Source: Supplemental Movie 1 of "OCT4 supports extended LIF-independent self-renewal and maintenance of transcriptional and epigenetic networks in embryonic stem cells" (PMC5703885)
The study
The authors ask how the level of the transcription factor OCT4 affects mouse ES cells grown without the cytokine LIF, which normally helps keep them undifferentiated. They compare wild-type R1 ES cells with a line carrying a doxycycline-repressible OCT4 transgene (iOCT4), and also test what each can turn into under differentiation conditions.

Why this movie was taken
It is the wild-type part of the differentiation tests; a companion movie shows the iOCT4 line. R1 ES cells, with no OCT4 transgene, were cultured in serum-free medium without LIF for two weeks to induce differentiation, then filmed live. It is a single transmitted-light view with no stain or fluorescent marker described; the blue-violet tint is not a reporter. The black bands above and below are empty borders. The file has 79 frames; frame interval, total duration and scale are not given, and no clock or scale bar is visible in the frames checked.

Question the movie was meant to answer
What do wild-type ES cell cultures look like, and how do the cells behave over time, after two weeks under these differentiation conditions?

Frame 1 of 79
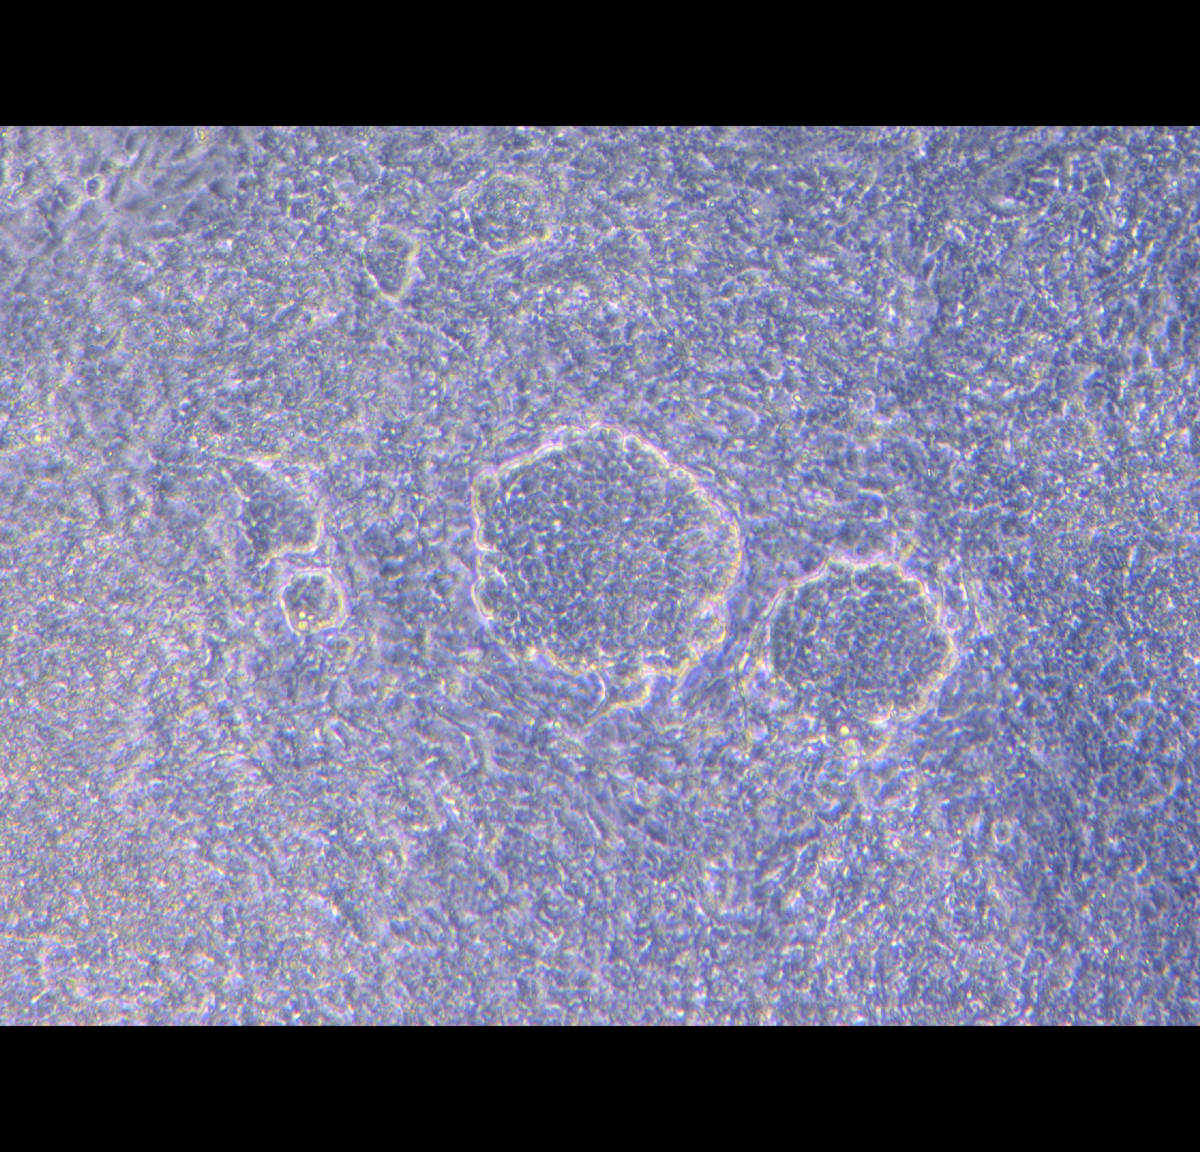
Mouse ES cells stay pluripotent through a network that includes OCT4, SOX2 and NANOG. LIF supports it by activating STAT3, and OCT4 dosage matters: in other studies, both excess and loss of OCT4 push cells toward differentiation. These R1 cells carry no OCT4 transgene, so they show how a culture with normal OCT4 control responds to two weeks without LIF or serum, as the reference for the iOCT4 line. Live filming can test for behaviours a still cannot show, such as migration, division or contraction.

The culture is now crowded and heterogeneous. Cells form a near-continuous, probably multilayered carpet, with flatter, more elongated cells in one corner and spindle-like cells streaming around the central islands. Within it, several compact islands hold small, tightly packed cells behind sharp, phase-bright borders. Such borders suggest strong cell–cell adhesion, probably cadherin-based, and a step in thickness where the island meets its neighbours.

The mixture fits a population that has left uniform ES-colony growth, but the islands' identity is open: they could be remaining ES-like colonies or differentiated epithelial patches. Without markers, shape cannot settle OCT4 status or lineage, and one frame cannot show whether any cells are moving or contracting.

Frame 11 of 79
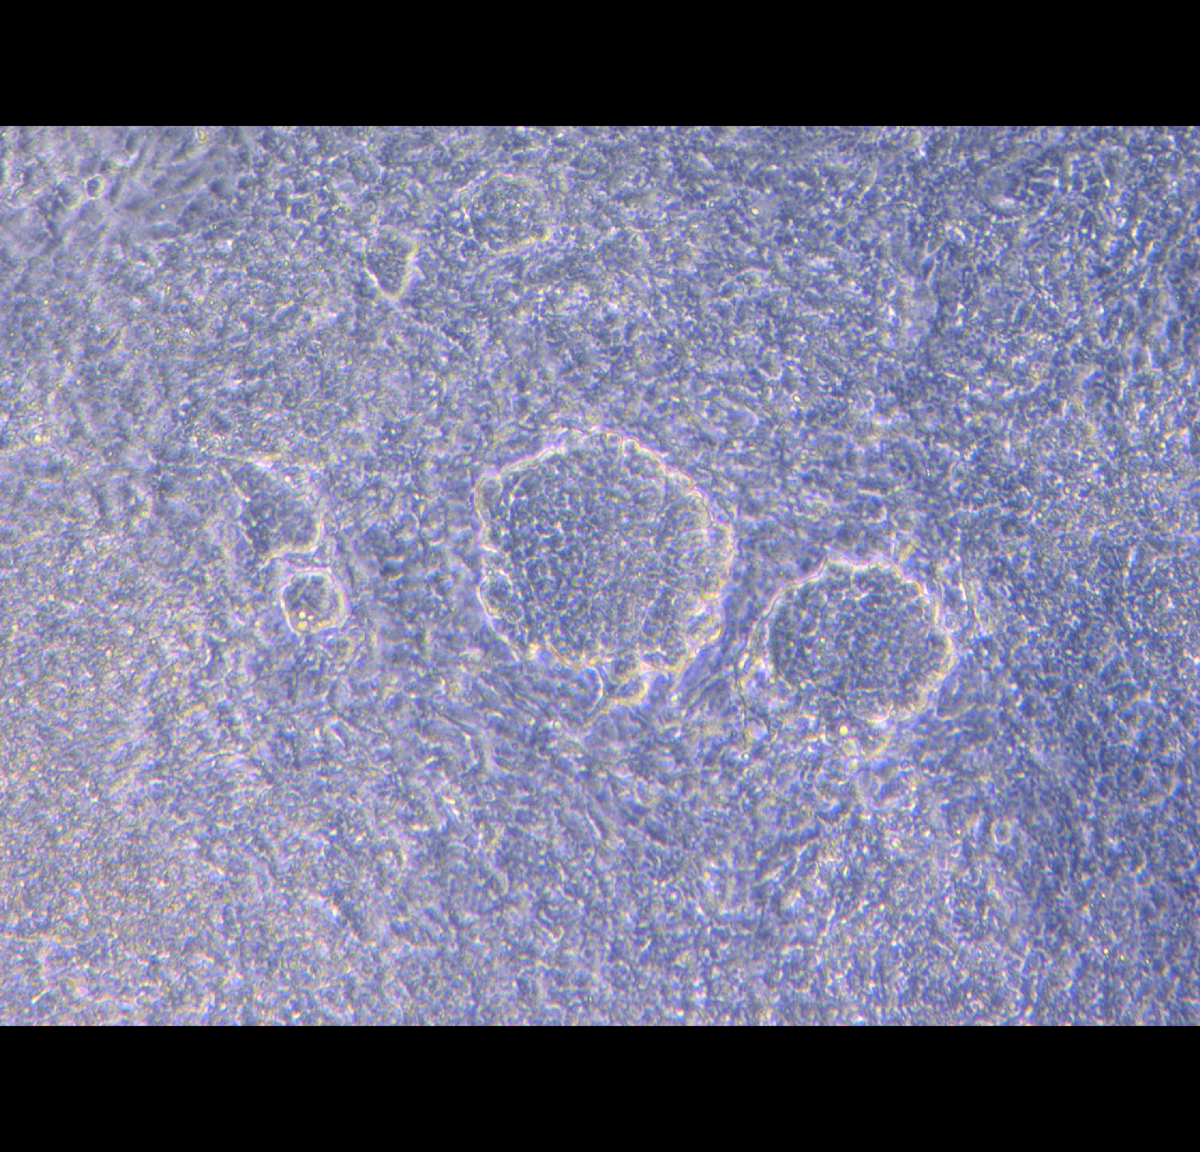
The culture is already beating in several places, and the central island has just contracted for the second time. The neighbouring island shortened alone at frame 2. The central island then made a half-sized beat across frames 4–5, in which its right and lower sides drew in first and its upper margin followed a frame later. It rested until frame 10, when the neighbour began another beat. By frame 11 all the central margins have moved inward by about 4% of the island's radius, with cells bunched and fold-like lines near the edge.

The neighbour is still shortened at frame 11: its far margin is drawn in by its own contraction while its near margin is pulled toward the central island. Much smaller twitches appear in a distant triangular island at frames 4 and 11, and the carpet at the far edge of the field jerks at frames 4–5. Tissue between these sites stays nearly still, which rules out stage drift.

Abrupt, coordinated shortening suggests actomyosin force triggered across coupled cells. In differentiating ES cultures, spontaneously beating patches are usually cardiomyocytes, in which an action potential crosses gap junctions and calcium drives sarcomere shortening. That is my leading guess; without a known frame interval, slower contractile cells remain possible.

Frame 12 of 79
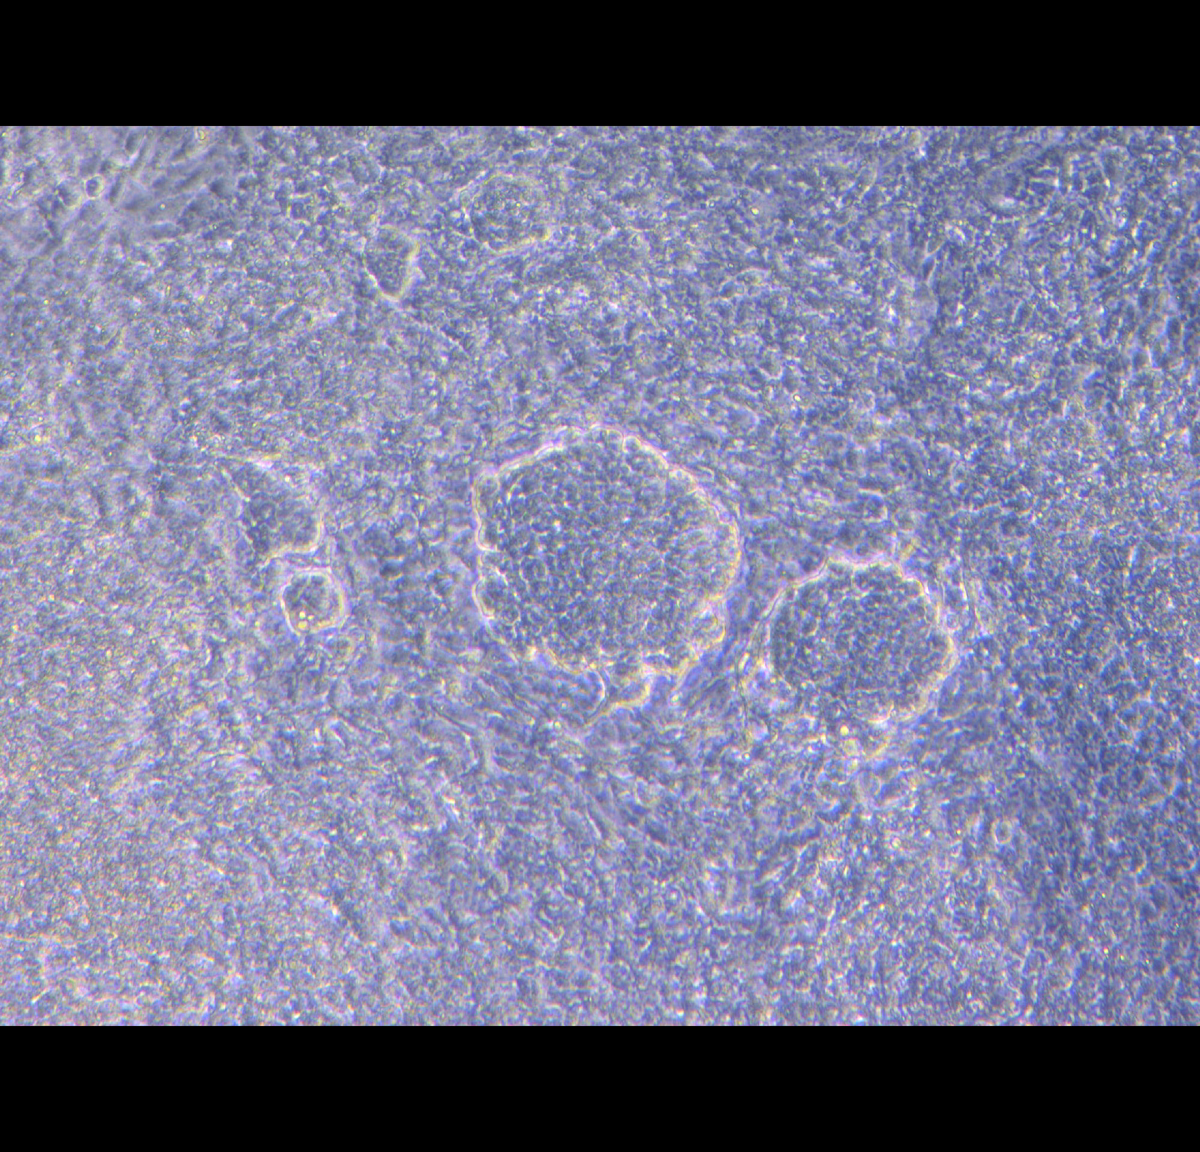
The central island is now relaxing, only one frame after it was seen shortened. Its margins have all moved back outward, recovering about four-fifths of the shortening, its bunched cells have spread apart, and the fold-like lines inside the right edge have largely smoothed out. The neighbouring island returns to rest in the same step: its far margin moves out as its own beat ends, and its near margin slips back as the pull from the central island is released. The triangular island also recovers.

This quick reversal argues against lasting compaction or cells migrating inward, and strengthens the case for a beat. If these are cardiomyocytes, calcium is probably being pumped back into the sarcoplasmic reticulum by SERCA and out of the cell by the sodium–calcium exchanger. Cross-bridges then detach, and the stretched junctions and matrix recoil. The central beats at frames 4–5 and 11 give one interval of about seven frames, too little to show a rhythm, and without a frame interval the speed cannot identify the cell type.

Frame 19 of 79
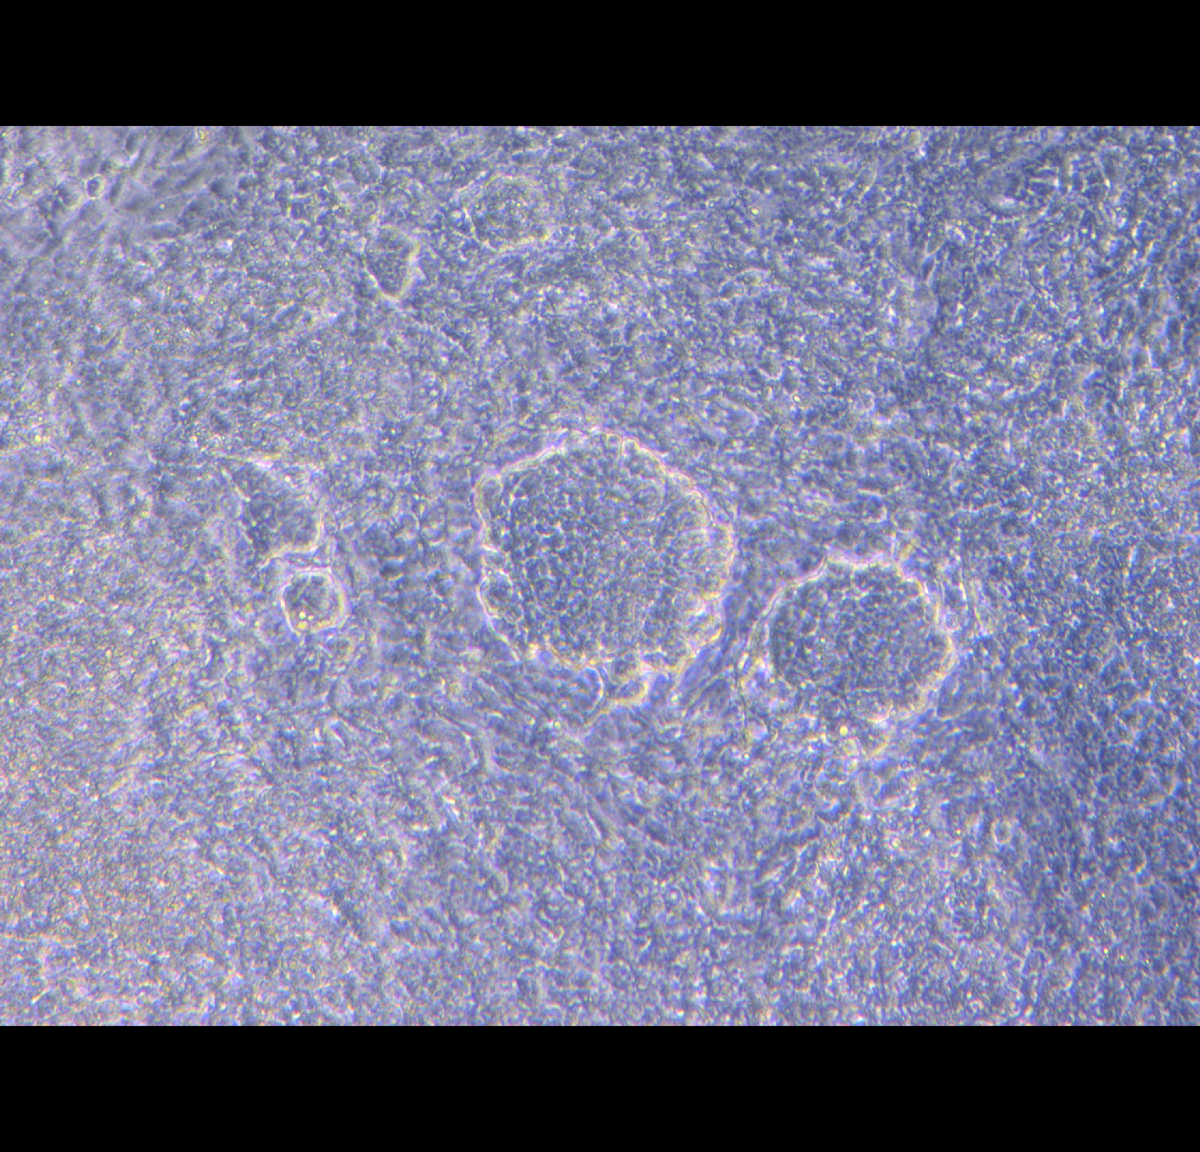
The central island is contracting a third time, after a longer rest. Its relaxation was nearly complete by frame 13, and it then crept very slightly further outward until frame 18, with no sign of a beat in between. By frame 19 all its margins have drawn inward, its cells have bunched, and fold-like lines have returned inside the edge. The neighbouring island is starting a beat of its own at the same moment: its far and lower margins move inward while its near margin is still pulled toward the central island.

Other tissue beat during the central rest. The pair of small islands on the central island's other side twitched at frames 15–16, and the carpet at the far edge of the field jerked at frame 16, so contractility is spread through the culture with different timings.

The repeated pattern strengthens the cardiomyocyte interpretation. In ES-derived cardiomyocytes, the pause is usually set by pacemaker cells, which slowly depolarise through HCN current and spontaneous calcium release until they fire. In mouse ES-derived cardiomyocytes engineered to overexpress HCN4, for instance, the HCN blocker ivabradine slows beating [PMC4575154]. That probably happens here, but calcium and voltage are invisible. The central pauses of about seven and eight frames suggest a rough rhythm; smooth-muscle-like cells remain possible.

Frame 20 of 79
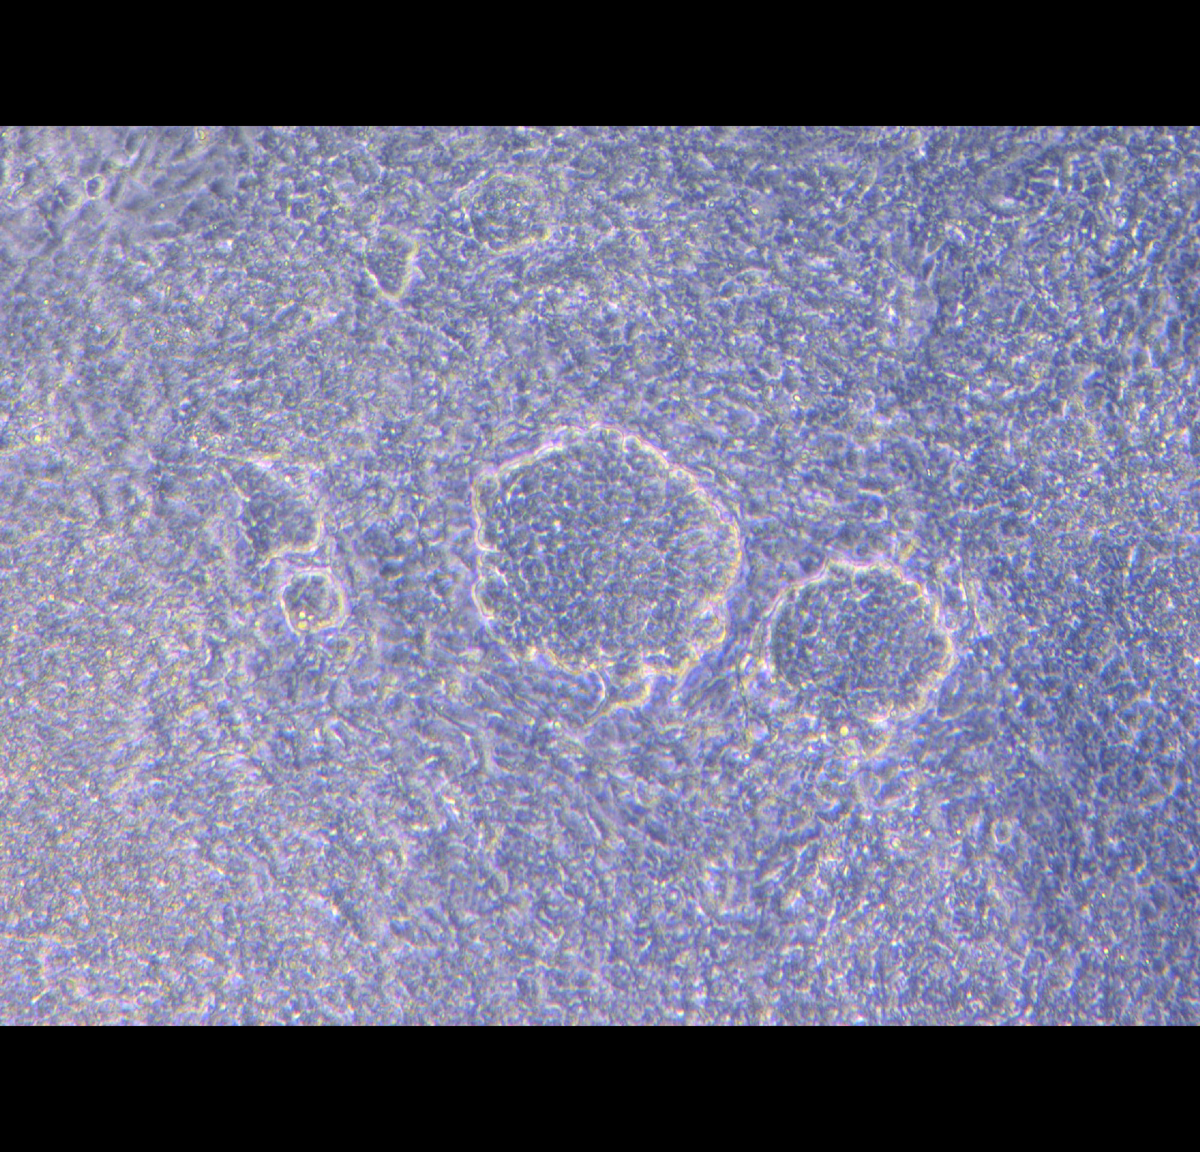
The central island is relaxing from its third contraction while the neighbour is itself contracting. The central margins have all moved back out, the folds inside the right edge have largely opened, and its bunched cells have spread into a more even mosaic. Its lower margin had drawn in about as far as its upper one, so the whole rim takes part rather than being held fast where strands join the surrounding tissue.

The neighbour's upper, far and near margins are now all drawn toward its own centre, so its near margin moves away from the central island. A pull from the central island would do the opposite, so this is the neighbour's own force, begun in the previous frame. The small triangular island twitches too.

The central cells keep their arrangement and the same notches return along the border, so they appear to deform and recover without trading neighbours. That fits cells held by strong junctions, with stretched matrix and cytoskeleton recoiling as calcium falls and cross-bridges detach. Repeated contraction–relaxation cycles in more than one island strengthen the case for spontaneous beating, most likely by cardiomyocytes, but sarcomeres remain undemonstrated.

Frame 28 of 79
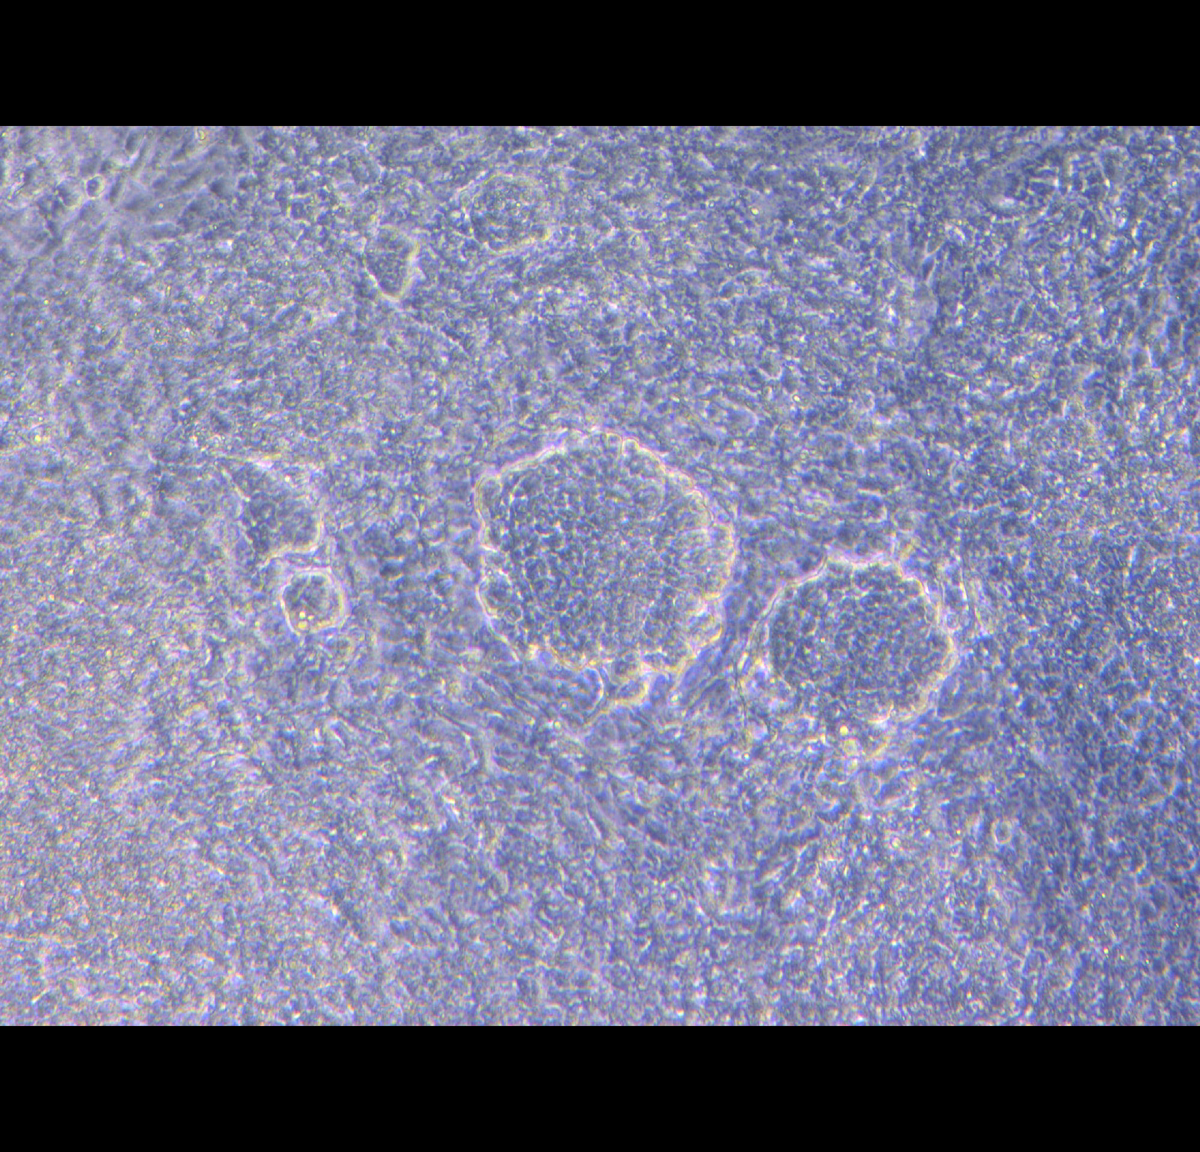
The central island is contracting a fourth time, about nine frames after the third contraction, against earlier pauses of roughly seven and eight. All its margins have drawn inward, the right side furthest, and its cells have bunched with folds inside the edge, whereas its outline was still expanded at frame 27. The neighbouring island does not contract this time: its near and upper margins lean toward the central island while its far margin stays in place, as a passive tug would produce.

Long rests broken by brief shortenings fit pacemaker-driven firing better than a steady build-up of cortical tension, which would probably draw the margin in gradually. During the rest the outline instead creeps slightly outward. The margins move within one frame step, so the trigger probably spreads through gap junctions at about the limit of what the frames can resolve.

Wild-type cells in this culture have therefore probably formed beating, cardiomyocyte-like patches. The pauses are similar but not equal, and lineage still needs markers such as cardiac troponin T.

